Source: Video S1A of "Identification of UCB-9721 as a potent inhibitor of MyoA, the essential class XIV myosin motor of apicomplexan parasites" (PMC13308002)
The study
The authors screened small molecules for effects on MyoA, the class XIV myosin motor of the parasite Toxoplasma gondii, and test one compound, UCB-9721, on the purified motor and on living parasites.

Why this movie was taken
It is probably the vehicle-only (DMSO) control for the compound movie. This is an in vitro motility assay without cells: recombinant wild-type T. gondii MyoA is adsorbed to a glass surface, and fluorescently labelled actin filaments are filmed on it. The bright rods and dots are actin filaments; the myosin is not visible. Single greyscale panel, 640 by 480 pixels; 600 frames. Frame interval and scale are not stated.

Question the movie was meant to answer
What do the actin filaments do on the myosin-coated surface in this condition, how many of them move, if any, and how fast?

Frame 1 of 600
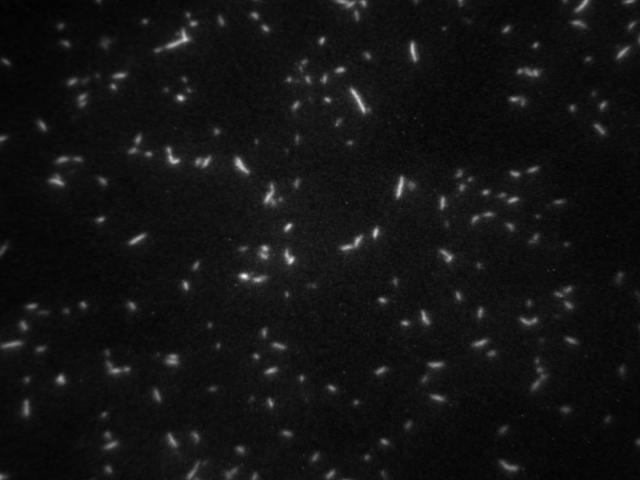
The system is a stripped-down version of the machinery that drives *Toxoplasma* gliding, invasion and egress. In the parasite, MyoA is anchored beneath the plasma membrane and pulls short actin filaments rearward; because those filaments couple to surface adhesins, the cell moves forward. Here the geometry is inverted: MyoA is fixed to glass and actin is free to travel. Known myosin mechanics predict that each ATP-driven cycle of binding, power stroke and release pushes a filament along with its pointed end leading, since MyoA steps toward the barbed end. The assay asks what fraction of filaments the motors move and how fast, probably with vehicle only, as the baseline for UCB-9721.

At this moment many labelled filaments lie on or very near the motor surface, mostly as short rods and dots with a few several times longer, so each probably engages a different number of heads. They point in all directions, as expected if motors are adsorbed without a common orientation and no flow aligns them. Some are bent or touch in V-shaped pairs, which could be crossing filaments or one filament held at several points. A single frame cannot separate gliding filaments from ones held by inactive heads; displacement along the filament axis will decide that.

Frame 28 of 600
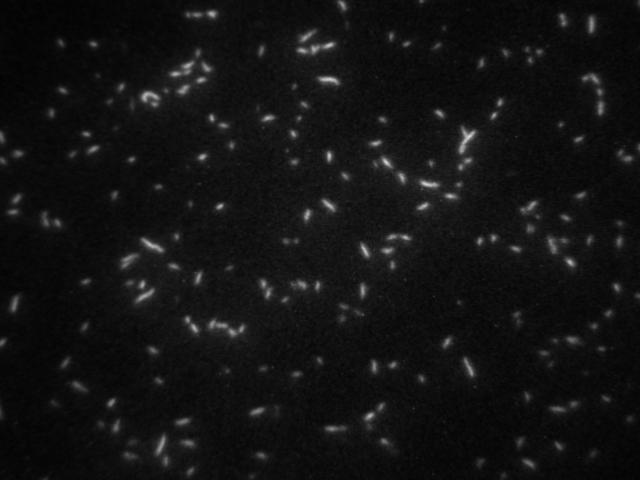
MyoA is actively propelling the actin. Nearly all filaments, including most short ones, have left their starting positions, with no obvious large immobile population. The longest one near the centre advances roughly along its own axis by several filament lengths, bending into S and arc shapes as it turns. Two neighbours travel in other directions: one comes down to meet it, while another approaches from the opposite side. Such independent headings rule out stage drift or bulk flow and fit motors pushing each polar filament according to its own orientation.

The three filaments converge into an angular cluster, then separate and keep moving, so at least this V-shaped contact was a passing encounter and not a stable join or pinning. The bends probably arise as the unanchored leading tip swings before the next head captures it. One filament curls into a hook and advances little, perhaps because its front is held while motors behind keep pushing. Without a time scale, speed remains unknown.

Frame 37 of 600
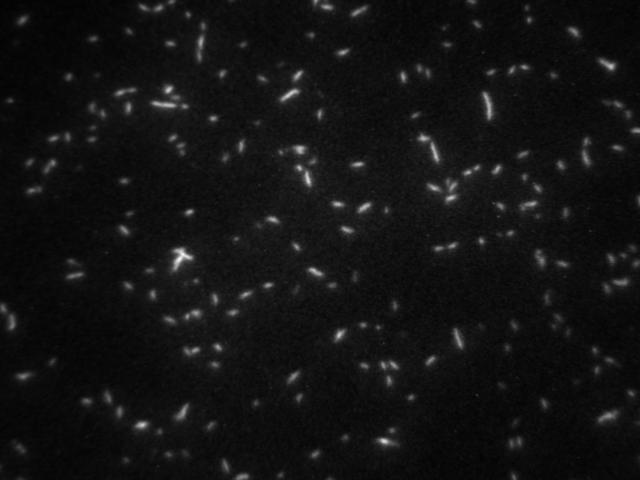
MyoA keeps most filaments gliding and steers them with no fixed track. Two short filaments meet head-on, overlap and pass along nearly the same line in opposite directions, so actin polarity, not the surface, sets heading, and the contact leaves no link. The long filament in the Y-shaped contact slides free and curves away, its rear following its front; a neighbour turns almost a right angle and straightens, with successive heads along the new path probably capturing its tip.

Short and long filaments cover broadly similar distances, as expected if head detachment, not head number, limits speed under low load. One rod barely advances, then speeds up along its axis, perhaps released from a head slow to detach. The hooked filament appears to straighten and creep forward, so any pinning was probably temporary. Elsewhere several filaments converge into a branched cluster, probably another crossing, though its separation is not yet seen.

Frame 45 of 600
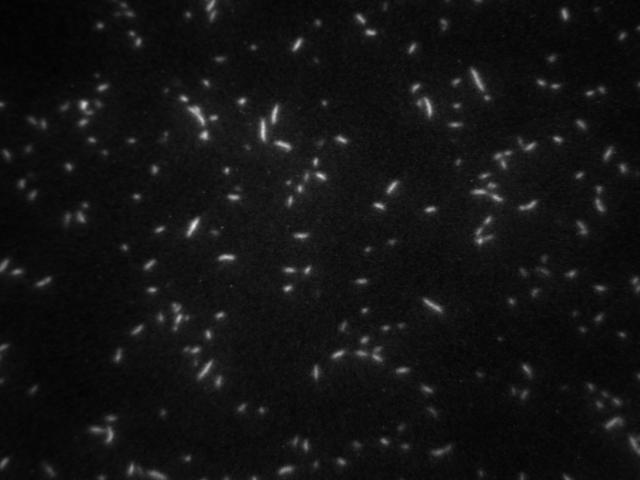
MyoA keeps the filaments gliding at a roughly even pace, and encounters between them leave no lasting links. The branched cluster from the last note comes apart into one long and two shorter filaments that leave on three different headings. It was therefore a crossing, not true branching or a shared anchor.

The motors also continue to steer by capturing the leading tip. One long filament bends into an arc and swings downward, its rear being drawn around the curve. Another hooks its tip briefly, then advances about one filament length. A short filament near the separated cluster covers a similar distance, again suggesting that speed depends little on how many heads are engaged.

In a second crowded spot, a rod moves away one way while several short pieces move off the other way. These are probably short filaments that crossed it; breakage by opposing motors is possible but cannot be shown here. No sizeable stalled population appears.

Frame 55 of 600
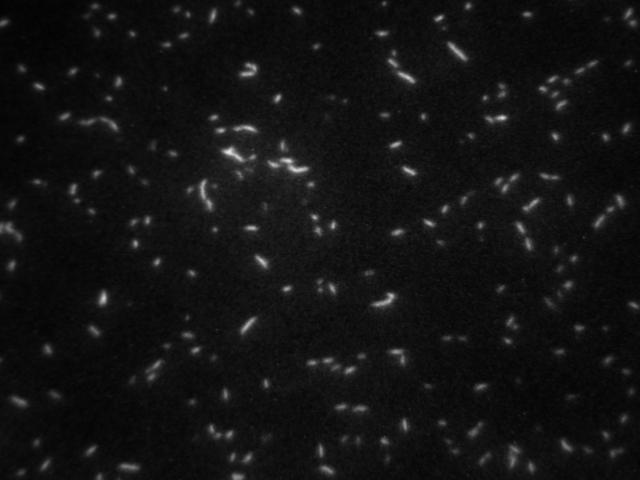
MyoA keeps the filaments sliding, and even its densest traffic jam so far clears. Near the centre, a long filament curves down between its neighbours and meets several others in a compact, star-shaped cluster that briefly becomes very bright. By the end it has emerged ahead of shorter rods, while one neighbour has slid off the opposite way. Opposing motor forces therefore did not knot them together. The flash needs no extra actin: the total signal in and around the cluster does not rise as the filaments stack up, so overlap explains it. A similar bright spot just before it elsewhere is two short filaments crossing, and they part again at once.

Motors also turn a short rod sharply: it bends into a hook, then leaves on a new heading, consistent with tip capture.

Among the long filaments, travel ranges from roughly one to two filament lengths, a spread of less than twofold, so "roughly even pace" holds only loosely. Local differences in active or slowly detaching heads could explain it. Not all the actin moves: two short filaments toward the left come to rest and stay put, joining a handful already still. Inactive or slowly releasing heads probably hold them, as a short filament engages few working heads to pull it free.

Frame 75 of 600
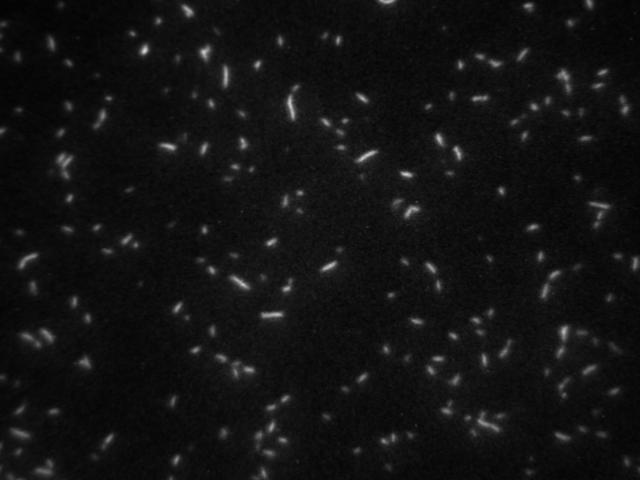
MyoA is still driving nearly all the actin, and filaments of matching heading can share a path without bundling. One very bright rod leaving the central jam resolves into two filaments gliding the same way. The shorter pulls ahead, covering roughly 1.4 times the longer one's distance after they part. They were therefore probably overlapping, with the same polarity but different speeds; the longer may engage more slowly detaching heads.

The motors also sustain long runs. One long filament draws its hooked rear straight and travels about four to five of its own lengths along a nearly level path without an obvious stop. Another arcs through about a right angle, its body following the tip. A third appears to fold into a hook and leave almost backward, probably a U-turn by tip capture, since fixed polarity does not let a filament simply reverse.

A small held minority persists: several short filaments keep exactly the same place while others glide past them.

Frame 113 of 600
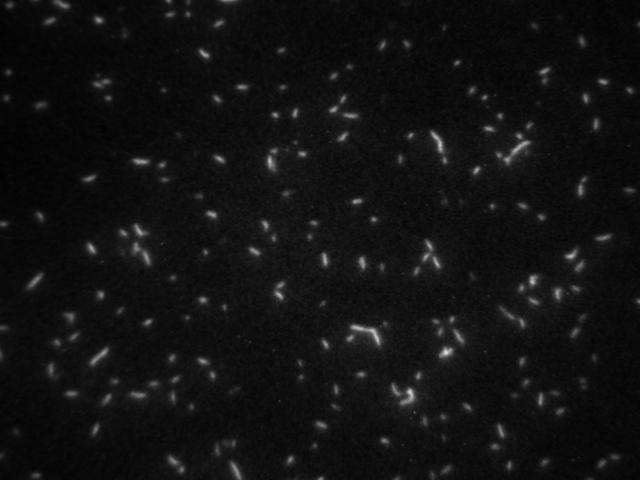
MyoA sustains long, nearly uninterrupted runs while steering filaments by their front ends. The long filament right of the upper centre advances about six of its own lengths along a gently wavy path, at a fairly steady pace. Another, upright with a kinked tip at the start, arches over and heads down the other side. Its body goes where the tip had pointed, which supports the tip-capture explanation.

This second filament slows as it bends and then makes up ground, so the two cover similar total distances. The larger differences over shorter stretches may therefore partly be brief fluctuations, perhaps from a slowly releasing head, that average out. That weakens my suggestion that individual filaments differ in steady speed.

Below the centre, a curved filament becomes a compact hook with little net advance, probably because its front is briefly held while motors behind keep pushing, though an overlapping neighbour could look similar. About 6% of the followed stretches show no movement, mostly short filaments fixed in one place. The rest keep their pace and length, so there is no sign yet of motor failure or widespread filament breakage.

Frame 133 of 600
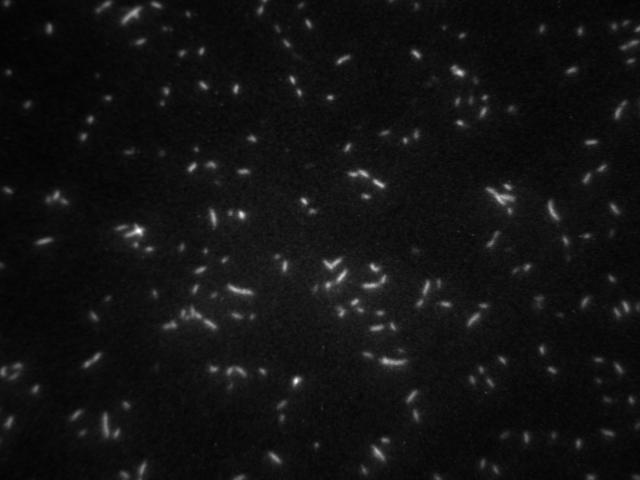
MyoA keeps nearly all the actin gliding, but two similar filaments can hold different speeds over a whole stretch. The long, sharply kinked filament below the centre resolves into two: a long one gliding one way at a steady pace for about four of its own lengths, and a shorter one leaving almost perpendicularly. The shorter one had already been climbing as a separate rod before they touched, so this was an encounter and not a break at the kink. A similarly long filament in the upper right glides just as steadily but covers only about two-thirds the long one's distance. The difference persists throughout this interval; local density of active or slowly releasing heads could explain it, though one pair cannot show whether filaments keep such differences for longer.

Two short filaments leave the central X-shaped cluster in tandem, keeping nearly the same gap along one track, so they share heading, and probably polarity, and move at the same speed. They may be pieces of one severed filament.

The compact hook lower down sheds an overlapping neighbour, straightens, then hooks again and turns through roughly a right angle. Any hold was temporary, and overlap contributed to its shape.

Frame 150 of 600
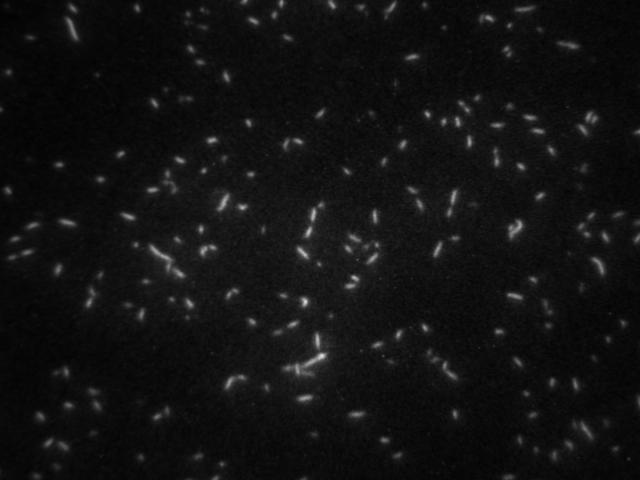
MyoA still moves nearly all the actin, and one filament now shows directly how an apparent reversal occurs. The long filament near the upper left heads down, hooks its front sideways, runs level, then climbs, its body following the tip through most of a U-turn. This supports my earlier guess that filaments turn around by leading-tip capture, without reversing their polarity-set direction.

Below the centre, another long filament buckles into a U, then straightens while continuing the same way. Its front was probably held briefly as rear motors pushed, then released. Above the centre, two short filaments travel in tandem with an almost constant gap, so they share heading and speed; common origin remains unproven.

To the right, a filament curls into a tight hook beside a short filament that stays still, and makes little net progress, while a nearby one travels about three lengths. Just below it a rod glides about two to three lengths, then stops dead and stays straight for the last seven frames. A hold at the front would buckle a pushed filament, so this rod is probably gripped nearer its rear or at several points. Such arrests are local: about 8% of followed stretches show no movement, against 3% at the start, and the remaining filaments keep their pace.

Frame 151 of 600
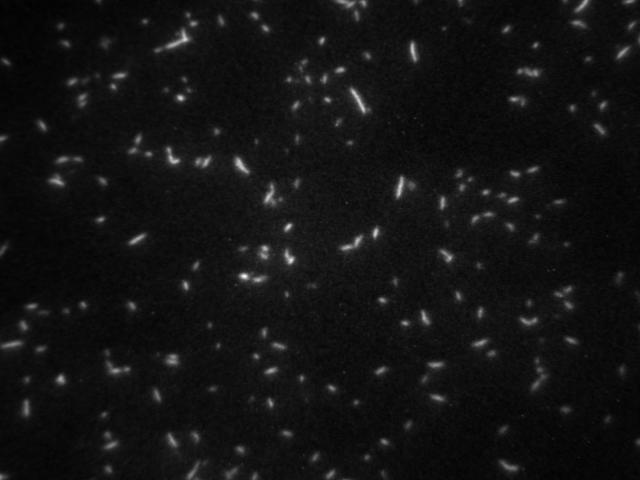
The actin did not rearrange here, and this is not a new field: the recording starts again. Every filament, the long diagonal one near the upper centre included, lies exactly where it lay at frame 1, with the same bends and contacts. Free filaments on a motor surface, each pushed along its own wandering path, could not return together to their starting places. MyoA had no part in the change.

The record of the living assay is therefore 150 frames long, and it ended at frame 150. Tracks cannot be carried across the join, so the fates of the tightly hooked filament and of the rod that had stopped beneath it remain unknown. The apparent recovery of held filaments at this step is only the return to an earlier time.

What the single pass established still stands: nearly all filaments glide, a small and growing minority is held, and turns follow the leading tip. Another patch or another preparation would be needed to test whether these features are general, and this frame supplies neither.

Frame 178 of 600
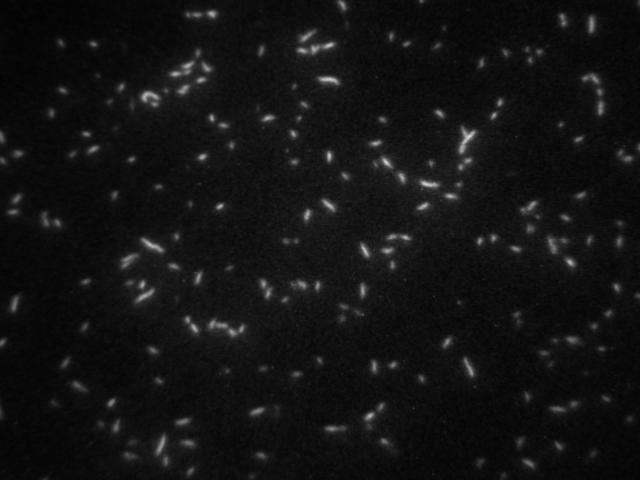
MyoA does nothing new here, because these frames replay frames 1 to 28 exactly; they are no second test of the motor. Three long filaments again show gliding best. One runs rightward, one comes down from above and one climbs; they meet in a zigzag, then separate and keep their courses. Known MyoA polarity would make each pointed end lead, and the contact neither links nor reverses them. By the end the climber has swung leftward, its body following its tip.

Their paths are similar: about four to five body lengths for the longest filament and six to seven for the shorter climber. This agrees with head detachment, more than head number, limiting speed. Short rods are widely displaced too, and only about 3% of the followed stretches show no movement.

The exception is a long filament at the upper left, which turns downward, hooks and curls into a nearly closed loop with little net advance. Its front is probably held while rear motors push, although tight circling is also possible.

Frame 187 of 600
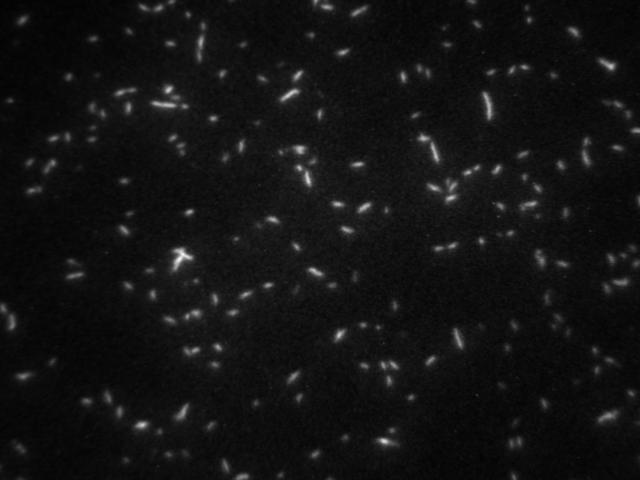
MyoA's action here is the replay of frames 28 to 37, so it adds no new case. The curled filament at the upper left again shows that its trap was temporary. Its nearly closed loop opens and straightens beside the old site, so a front hold that let go is likelier than sustained circling, although neighbours overlap it as it opens.

Elsewhere, the motors turn filaments from the front. One long filament right of centre slides level, hooks upward, then leaves upright and slightly back, a turn of more than a right angle. The diagonal one above it loses its Y-shaped contact and turns upright, its rear lagging on the old heading. These two and a third, arcing down at the top, travel similar path lengths, roughly one and a half to two body lengths each.

A filament at the lower right seems almost held, then slides freely along its axis, perhaps released by a slow head. At left, several filaments converge into a bright, branched cluster, the crossing already seen to come apart on the first pass.

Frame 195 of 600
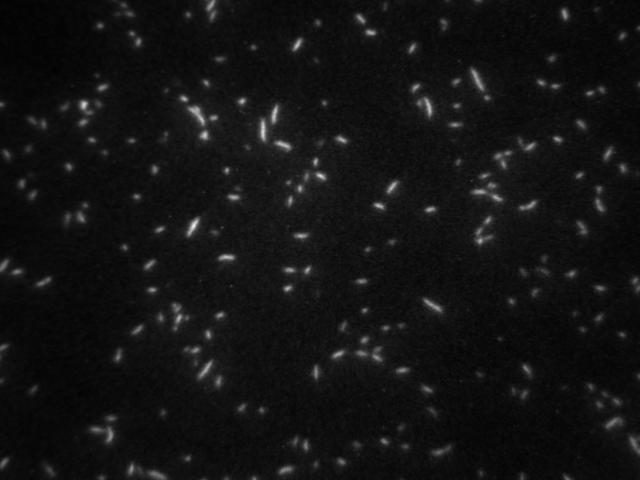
MyoA again pulls the branched cluster at left apart, in frames that replay 37 to 45, so this is the same crossing and not a second one. One filament leaves climbing, a shorter one slides off rightward and another leaves down to the left. After they part, the rightward one covers about a quarter more distance than the climber, a modest difference between neighbours on the same patch.

The filament released from the loop keeps moving: it bows into an arch and turns downward, its body following the bend. This supports a temporary hold, since a permanently bound front would not lead it away.

Near the top centre, two filaments glide down one track in tandem and cover similar distances, so they probably share polarity. The longest filament, at upper right, climbs only about one body length, briefly hooking its tip before straightening; several shorter ones travel farther relative to their own lengths. That is what a shared speed predicts, so it needs no extra drag on the longest one. Only a few short filaments stay still.

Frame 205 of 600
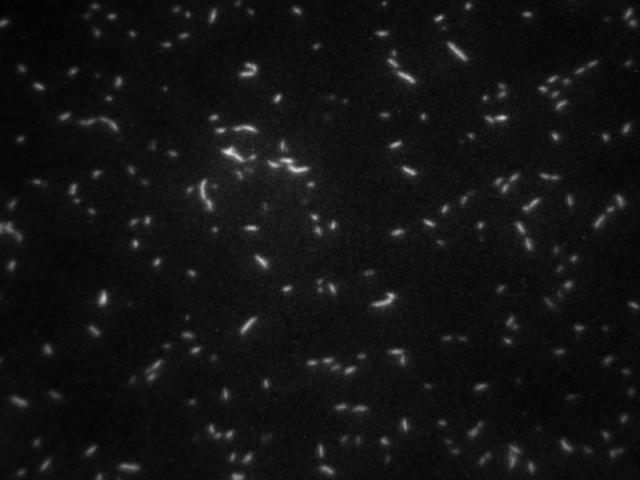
MyoA drives several filaments through a tight crossing without tying them together, in the same event already seen in frames 45 to 55. Left of centre, one upright filament curves down and right while a shorter rod slides past it leftward and a second upright filament follows from above. Others join, and the crowd brightens into a star, then disperses into separate rods within a few frames. The leftward rod keeps its course and the curving filament leaves down and to the right, so opposing motor forces did not lock them.

Overlap explains the brightness. The total signal around the crowd does not rise as the star forms, and the brief flash near the top just before it is two short filaments crossing, which then part. No passing aggregate is needed.

The longest filament, at upper right, climbs about as far as its shorter neighbour, within roughly a tenth or two, though that is only about one of its own lengths. At the left, two short filaments come to rest and stay, the start of a visible held minority.

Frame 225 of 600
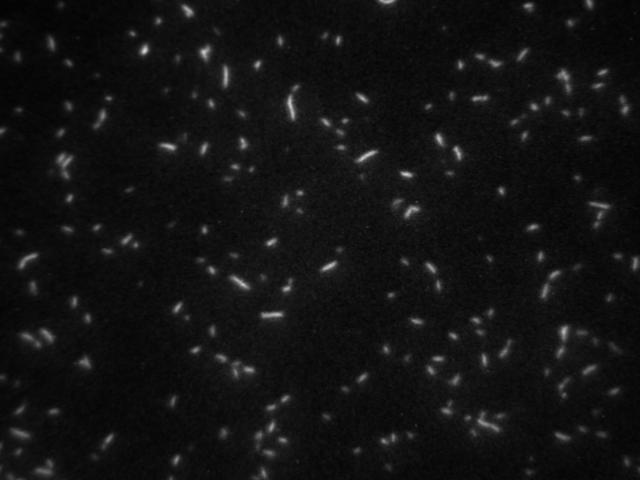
MyoA keeps nearly all the actin gliding, and left of centre it sorts what remains of the crowd into single filaments, as in frames 55 to 75, which these frames replay. One unusually bright rod leaving rightward resolves into a longer and a shorter filament; the longer then angles upward while the shorter runs on, covering roughly 1.4 times its distance. This is the overlapping pair already described, so it remains one case: same polarity without bundling, the longer slower, perhaps because it engages more slowly detaching heads. It cannot establish a length effect.

Behind them, a long curved filament turns from level to upright, its body following the tip. Below the centre, two filaments each hook briefly, then leave on new courses, fitting tip capture. A third straightens its hook and glides level for about four to five of its own lengths.

The longest filament, at upper right, slides out of the field after about two lengths, so it was not persistently held. Several short filaments stay fixed, about 6% of the followed stretches.

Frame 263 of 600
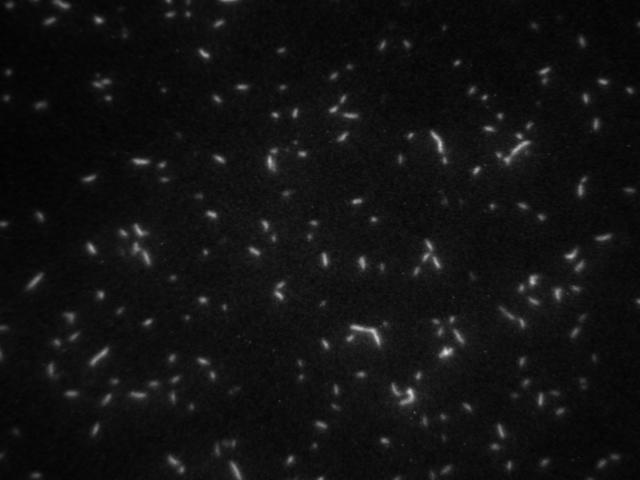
MyoA sustains long runs while steering filaments through successive turns; these frames replay 75 to 113 and add no new filaments. The long curved filament that had turned upright left of the centre arches over, glides rightward and turns down, its body following its tip. A second long filament, starting ahead of it, weaves rightward, dips, then climbs again. Each covers roughly five to six of its own lengths, and their paths differ by only about a tenth, so these two give no sign of a persistent speed difference. The first seems to advance less while bent in mid-course, then makes up ground, perhaps because a head near its front is slow to release.

Below and right of the centre, a bright star-shaped cluster and a nearby X both open into separate rods, so opposing pulls leave no lasting links. The sharply angled contact below the centre is two touching filaments: the shorter climbs up to the long one as a separate rod before they meet. About 6% of followed stretches stay still, mostly short filaments, and filament lengths do not shift.

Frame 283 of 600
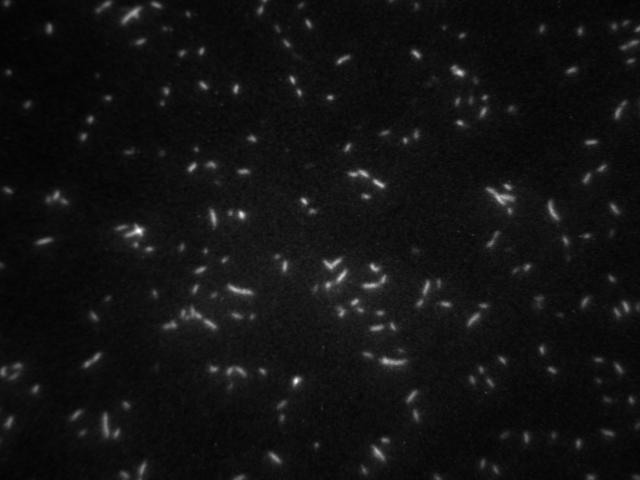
MyoA keeps nearly all the actin gliding, and the sharply angled contact below the centre comes apart, as in frames 113 to 133, which are replayed here: a long filament leaves leftward and a shorter one climbs away. Both keep to their own axes, and the shorter one had arrived as a separate rod, so these were two touching filaments and no break. Their early pace is nearly equal despite the length difference, so length alone does not set speed.

Two short filaments leave the X near the centre in tandem, the rear one retracing the front one's path at an almost constant gap, as expected of matching polarity. A long filament at upper right glides without an obvious stop but covers only about two-thirds of the leftward one's distance. This is the same pair compared on the first pass, so it does not strengthen the case for lasting speed differences.

Lower down, a climbing filament appears to hook its tip, pause briefly as an arch, then leave leftward, fitting tip capture. Short filaments held in place account for about 8% of the followed stretches.

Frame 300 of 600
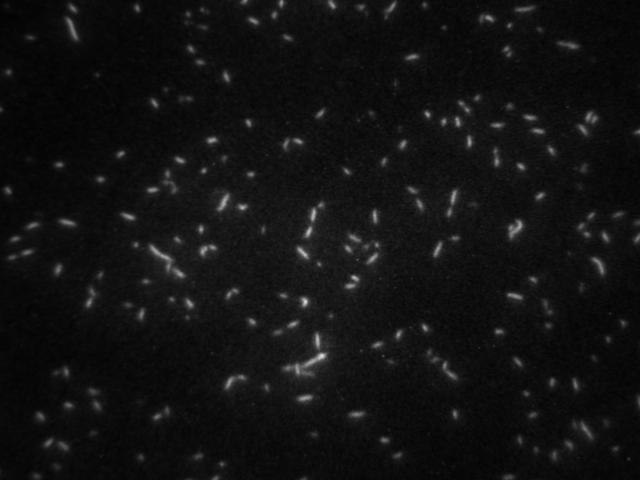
MyoA keeps nearly all the actin gliding through the replay of frames 133 to 150. The long filament at the upper left comes down, hooks its front, slides level to the left and then climbs, its body tracing the tip's path. This is the U-turn already described, not a second one, so tip capture rests on this filament and the several smaller turns.

Two other long filaments, left of and below the centre, each glide leftward about two and a half to three of their lengths, with paths differing by roughly a tenth. The lower one buckles into an S and a U, then straightens and goes on, so any front hold was brief. Near the centre, two short filaments turn downward in tandem, their gap nearly constant.

Right of centre, a filament curls into a tight hook beside a still, short filament and barely advances, its front probably held while rear motors push. Below it a rod glides, then stops and stays straight to the end. A hold near its rear would leave it straight, whereas a hold at the front should buckle it. Together with fixed short filaments, about 8% of followed stretches do not move. The new cluster below the centre is unresolved.

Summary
TgMyoA fixed to glass pulls actin filaments along by ATP-driven binding, stroke and release. Filament polarity should set each heading, pointed end leading, though polarity is not visible here. The assay record is only 150 frames: the file plays the same frames four times, restarting at 151, 301 and 451. Frames 151–300 therefore repeat the same filaments, and no second patch was seen. In frames 1–150 nearly all filaments glide independently. They converge and separate without lasting links (frames 28–75), and bright flashes at crossings are overlapping filaments. They hold long runs (75–133) and turn as the body follows the tip, including one U-turn by frame 150. Pace and filament length stay constant throughout, so motors and actin do not run down. A minority, mostly short filaments, is held in place, and its share grows from about 3% to 8% of followed stretches. By frame 150 one filament is still curled and a rod beneath it has stopped.

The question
Short and long filaments glide along their own axes in many directions, with about 175 in view. About 94% of followed stretches show movement, close to the 92.5% moving reported earlier for this motor without compound (PMC10185354). A typical moving filament advances about 0.4 of its own apparent length per frame, the long ones about 0.15–0.25. The movie itself carries no scale or frame interval. The supplement's legend gives 4.5 µm/s for the vehicle control; if filming was at 10 frames per second, as in that earlier assay, the record lasts 15 s. The pace nearly matches the study's movie taken as wild type (stated 4.6 µm/s). It is about 4.5 times that in the movie taken as compound-treated (stated 1.1 µm/s), where about half the followed stretches do not move. If all were filmed alike, this cannot be the compound video, and active MyoA in vehicle fits best. File order, more than speed, separates it from the wild-type video.

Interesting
1. Neighbouring filaments can move unequally: one covers about two-thirds of another's distance (113–133), and a shorter filament outruns a longer one after they overlap (55–75). Yet across 249 well-followed filaments, early pace predicts later pace only weakly (correlation 0.28), and long and short filaments differ by about a tenth at most. Much of the inequality is therefore fluctuation, perhaps from slowly detaching heads or patchy motor density. I am sure of the differences, not the cause. Vary motor density and ATP while tracking.

2. Some filaments hook or buckle and recover, while others stop outright (frames 143–150) or stay fixed. Inactive heads are known obstacles in such assays with muscle myosin (PMC6494787) and are my best guess here; short filaments engage fewer working heads to pull free. The rise in held filaments is clear in this record but is not seen in the wild-type movie, so it may be chance. Blocking inactive heads with unlabelled actin should free them if I am right.

3. Two short filaments glide in tandem along one track with a nearly constant gap (113–150). They could be pieces of one severed filament or follow a favourable motor path. Shared heading is clear; common origin is a guess. Two-colour actin would separate these: mixed-colour pairs argue against severing.

